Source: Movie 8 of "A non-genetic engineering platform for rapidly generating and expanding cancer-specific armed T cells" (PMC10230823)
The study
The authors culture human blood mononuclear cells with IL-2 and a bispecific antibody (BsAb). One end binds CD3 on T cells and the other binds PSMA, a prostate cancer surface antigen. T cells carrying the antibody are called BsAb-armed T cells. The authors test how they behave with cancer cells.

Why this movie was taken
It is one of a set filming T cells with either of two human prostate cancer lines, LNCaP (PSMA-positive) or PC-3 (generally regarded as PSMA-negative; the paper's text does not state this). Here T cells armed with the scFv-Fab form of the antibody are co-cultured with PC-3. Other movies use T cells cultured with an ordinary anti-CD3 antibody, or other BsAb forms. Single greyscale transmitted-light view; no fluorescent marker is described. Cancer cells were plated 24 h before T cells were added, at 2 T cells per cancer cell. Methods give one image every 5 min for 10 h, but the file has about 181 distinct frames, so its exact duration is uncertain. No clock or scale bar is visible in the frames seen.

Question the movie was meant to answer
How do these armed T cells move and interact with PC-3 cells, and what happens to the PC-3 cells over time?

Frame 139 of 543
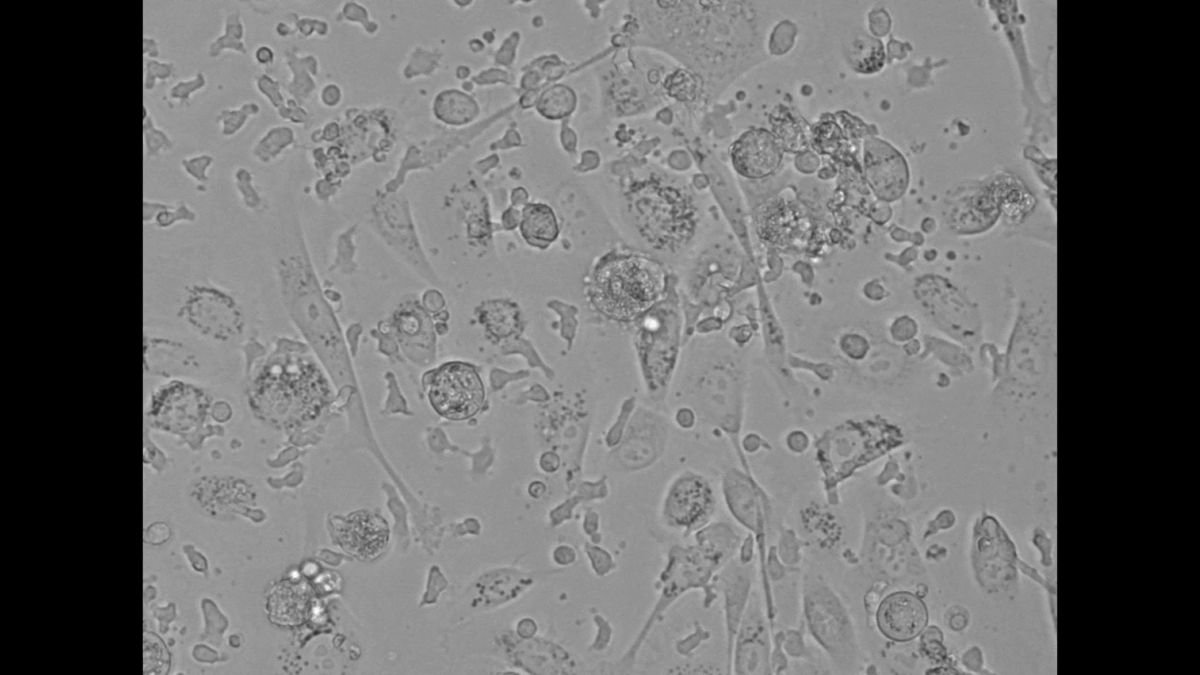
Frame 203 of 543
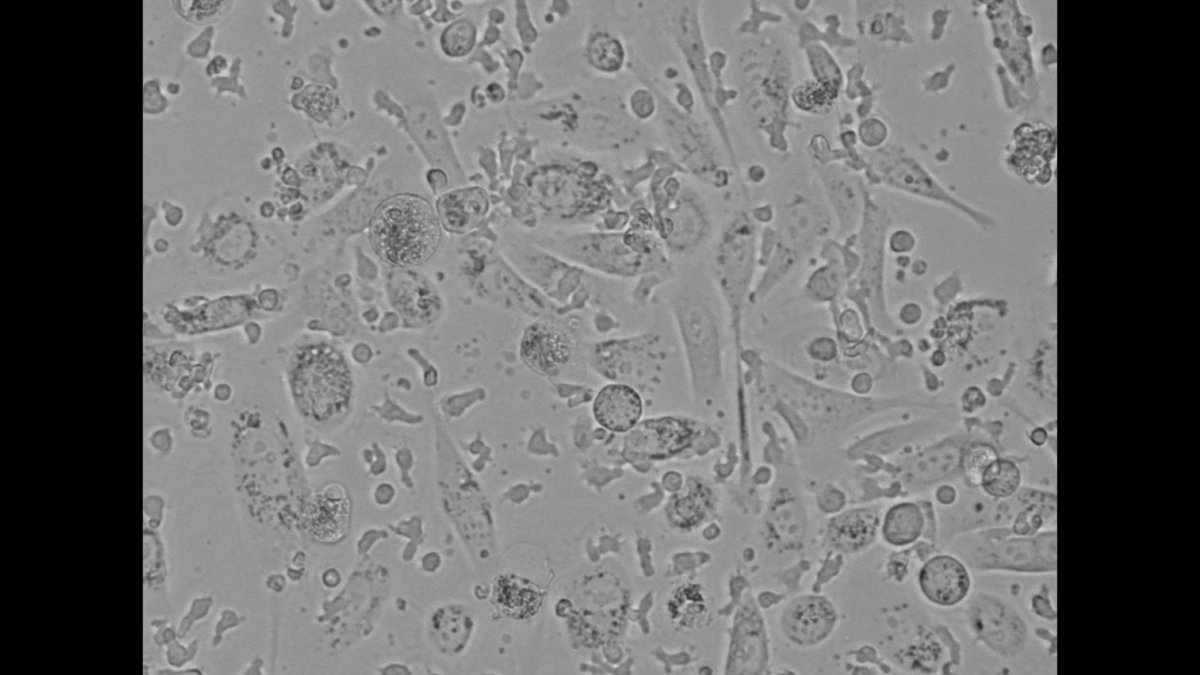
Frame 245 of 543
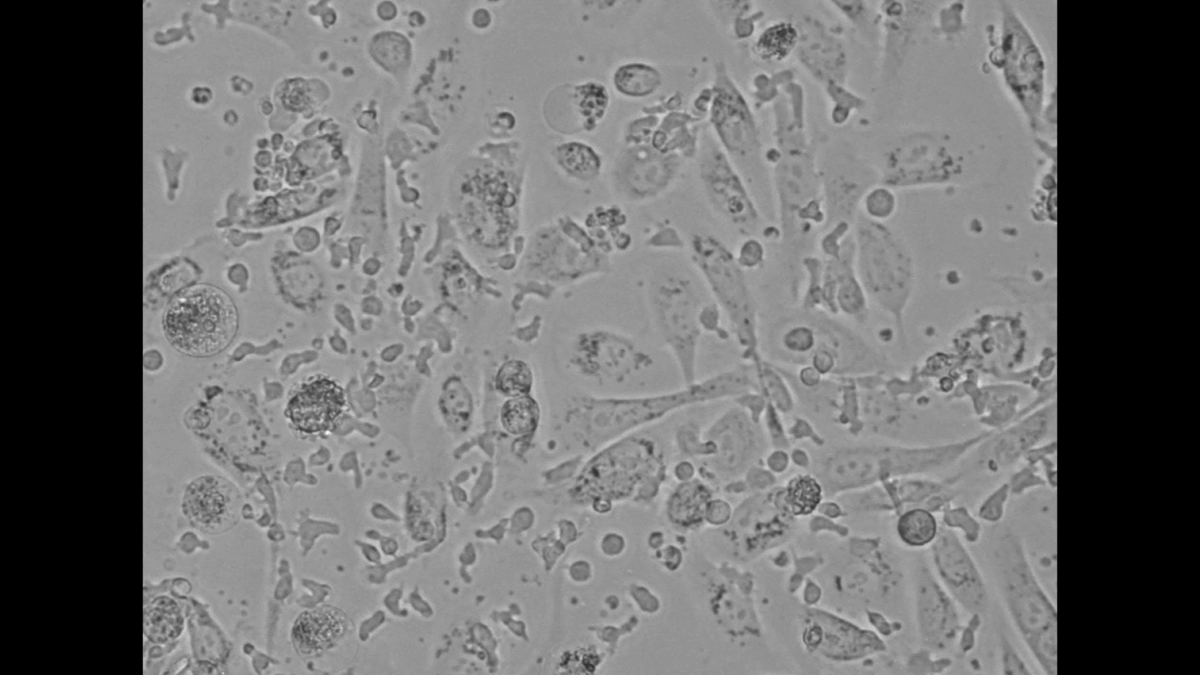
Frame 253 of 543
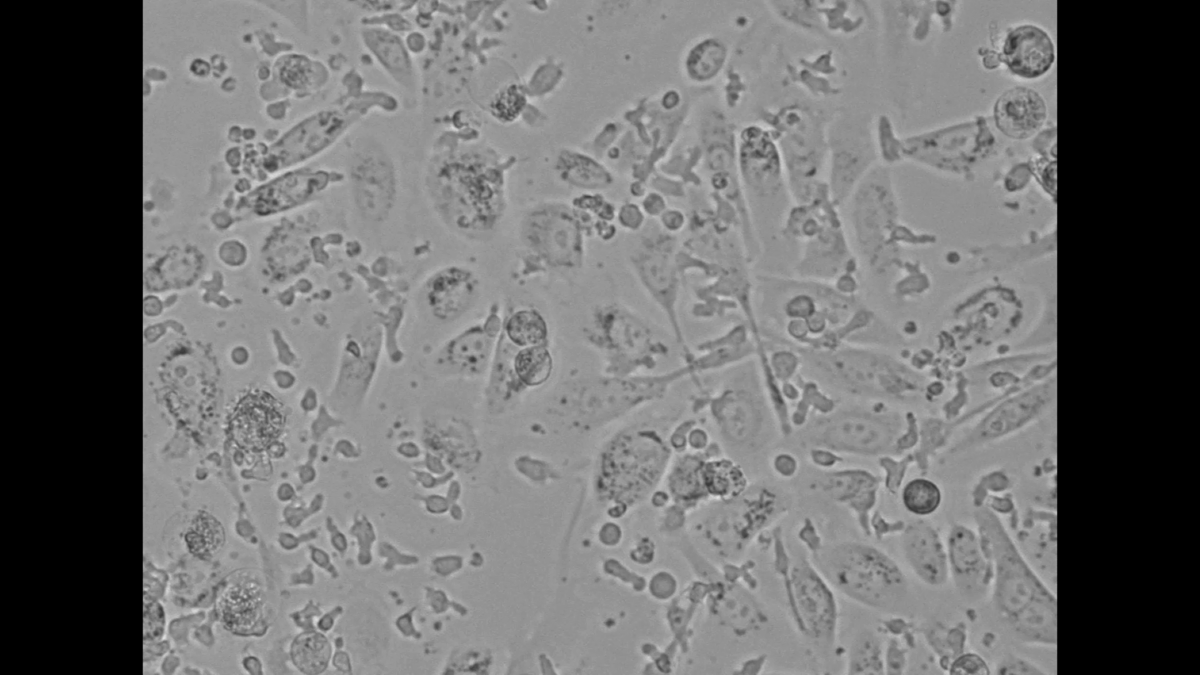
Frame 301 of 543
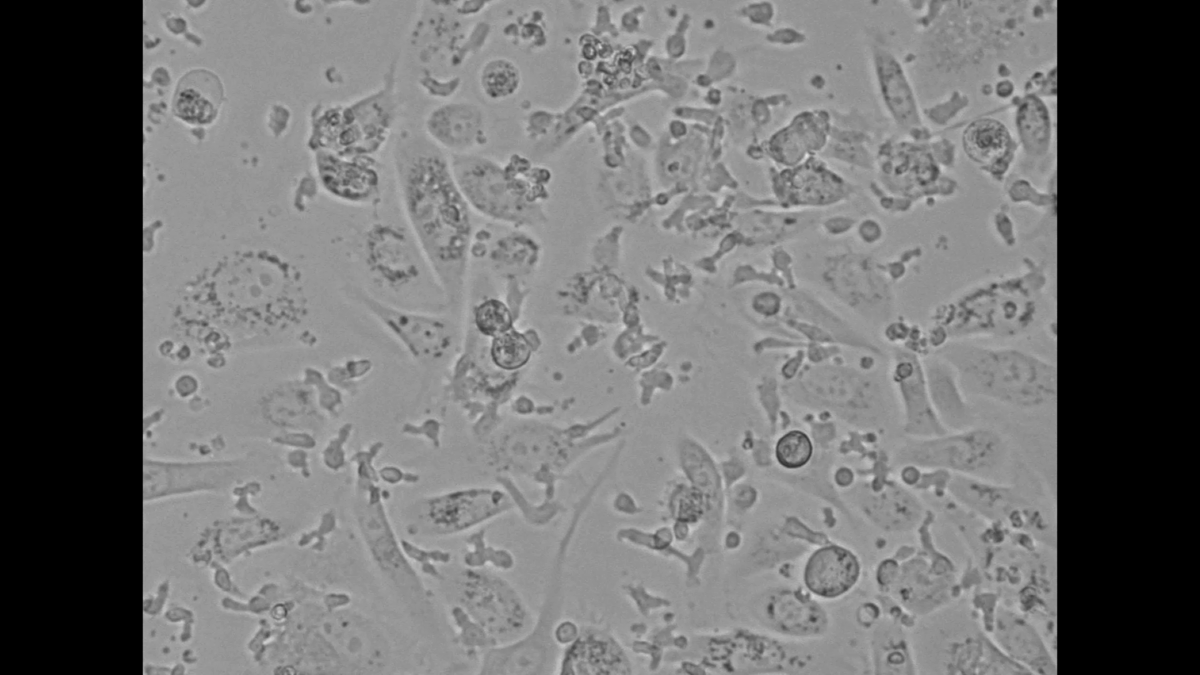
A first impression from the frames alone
The clearest collapses all strike large, granule-rich PC-3 cells. Seen: the three collapses from an attached state that stayed blistered (by 139, 245 and 341) were all in granular, well-spread cells. The large granular cell that rounded around 402-409 did divide, but its halves never respread and probably end as blistered bodies by 494-497. Many completed divisions with respreading involve smoother rounded cells. Inference: a pre-existing state (lysosome or lipid loading, senescence, high ploidy) may set who dies more than T-cell contact does. Against it, a dark ring-granuled cell at lower right persists from about 386 to 541, and large granular cells are easier to notice dying. The number of cases is very small.

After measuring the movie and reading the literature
Collapsing PC-3 cells were granule-rich, not always large
In one film of prostate cancer cells with T cells, 5 of 37 followed cells suddenly shrank and blistered; four of these five were among the 12 most granule-filled, but the other eight of those 12 were not seen to collapse, and the cause was not tested.

The tests that would settle this are missing: scoring blind to fate, a smooth-cell death rate, T-cell contact for each cell, and a PC-3 film without T cells. None could be run here.

What is seen is modest. The three collapses the first reader named are real (3 of 3). Each attached cell turns into a blistered dark ball within one saved image, at frames 97-100, 232-235 and 313-316, earlier than the listed 139, 245 and 341. Reviewing the whole field and tracing bodies backwards added two more, near frames 220 and 310. All five looked granular, but two were compact and mid-sized, so 'large' does not hold. Many other dark bodies float in already dead.

Granular cells are common, so the base rate matters. I marked 37 attached PC-3 cells at frame 97, knowing the outcomes, and measured dark-granule area automatically. Four of the 12 most granular collapsed, against one of the other 25; AUC was 0.74-0.85 over nine settings. Against this, eight of those 12 were not seen to collapse, some leaving the view. Individual collapsers ranked as low as 22 in some settings, and just before their own collapse the three original cells ranked only sixth of 37, fifth of 39 and seventh of 41.

Other cases also go against a simple rule. The cell usually scored most granular did not collapse while attached; it appears to have divided later, after which its halves blistered. A fairly granular cell rounded and became a pair. One of the smoothest cells rounded near frame 205 and stayed round for a long time, so smooth cells can be lost by another route. Tracking failed more often on smooth cells, which could hide deaths.

Whether cell state matters more than T-cell contact cannot be told. The labelled unarmed PC-3 control (file 6) shows smooth, clumping, LNCaP-like cells, while file 1, labelled LNCaP, looks like PC-3; they may be swapped. Movies 7, 9 and 10 contain granular cells and ballooned bodies, but none could be scored.

The paper says T cells did not attack PC-3 and plots near-zero release. The passages read do not describe granules or single deaths; the stills of Fig. S6 were not seen. The nearest opened work shows drug-treated, lysosome-rich breast cancer cells becoming sensitive to lysosomotropic drugs.

I favour background death of stressed, granule-loaded cells (about 45%), with base rate and visibility the main rival (about 35%).

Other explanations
1. Base rate plus visibility, about 35%. Granular cells are common and shrink into conspicuous dark bodies, while smooth losses are paler. For: ranks just before collapse were only the top 5-27%; the tracker lost smooth cells more often. Against: no smooth attached cell was seen to blister in the 12-frame review of the whole field, which is not a complete census.
2. T-cell killing, specific or bystander, that happens to hit granular cells, about 12%. For: T cells are always nearby. Against: no obvious swarming at the 232 onset; the paper reports no attack and no PC-3 release. Contact was not scored.
3. Cell-in-cell or attached dead bodies burdening the host, about 5% overall, but plausible for 1 of 5, the 313 case, which carried two round bodies for about 28 images.
4. Granules mark early dying itself, about 3%. Against: in the best-followed cell they precede collapse by at least 45 images.
Illumination or compression artefact is unlikely for the events, since neighbouring cells look unchanged in the same images.

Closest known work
PMC11961731 (opened, selected passages) is the nearest: breast cancer cells made senescent-like with abemaciclib gain lysosomal mass and become sensitive to lysosomotropic drugs. Same: a lysosome-rich state linked to death. Differs: drug-induced, breast cells, stained, no T cells. What is left as new is only a small case: in one film, granule load in unstained PC-3 cells seen before 5 abrupt collapses; the granules are not shown to be lysosomes.
PMC10380821 (abstract opening only): cell lines contain giant polyploid or senescent cells, described as able to stay viable and give progeny; supports heterogeneity, not fragility.
PMC8484462 (abstract opening only): label-free classification of T-cell killing; not about prior granularity.
PMC5341392 (abstract opening only): a lysosome-destabilising drug in glioblastoma.
None seen reports that granule-rich PC-3 cells preferentially collapse; only three searches were made.

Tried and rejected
Global drift correction: lag-10 correlation stayed near zero after stabilising because T cells dominate the image, so it was used only as a guide. Template tracking: reliable for several granular cells, often jumped for smooth ones (a check failed with an error), so no death rates were computed. Automatic texture-jump detector: its top hits in the main movie did not include the known collapses as clean events, so it failed its positive control and its lists for other movies are not evidence. Many dark bodies float in already dead and were not counted. Checks returned no pictures because the picture limit was reached; nothing is claimed from them. Respreading of cell 15's daughters was not verified, and the claim that smooth mothers divide more often was not tested.

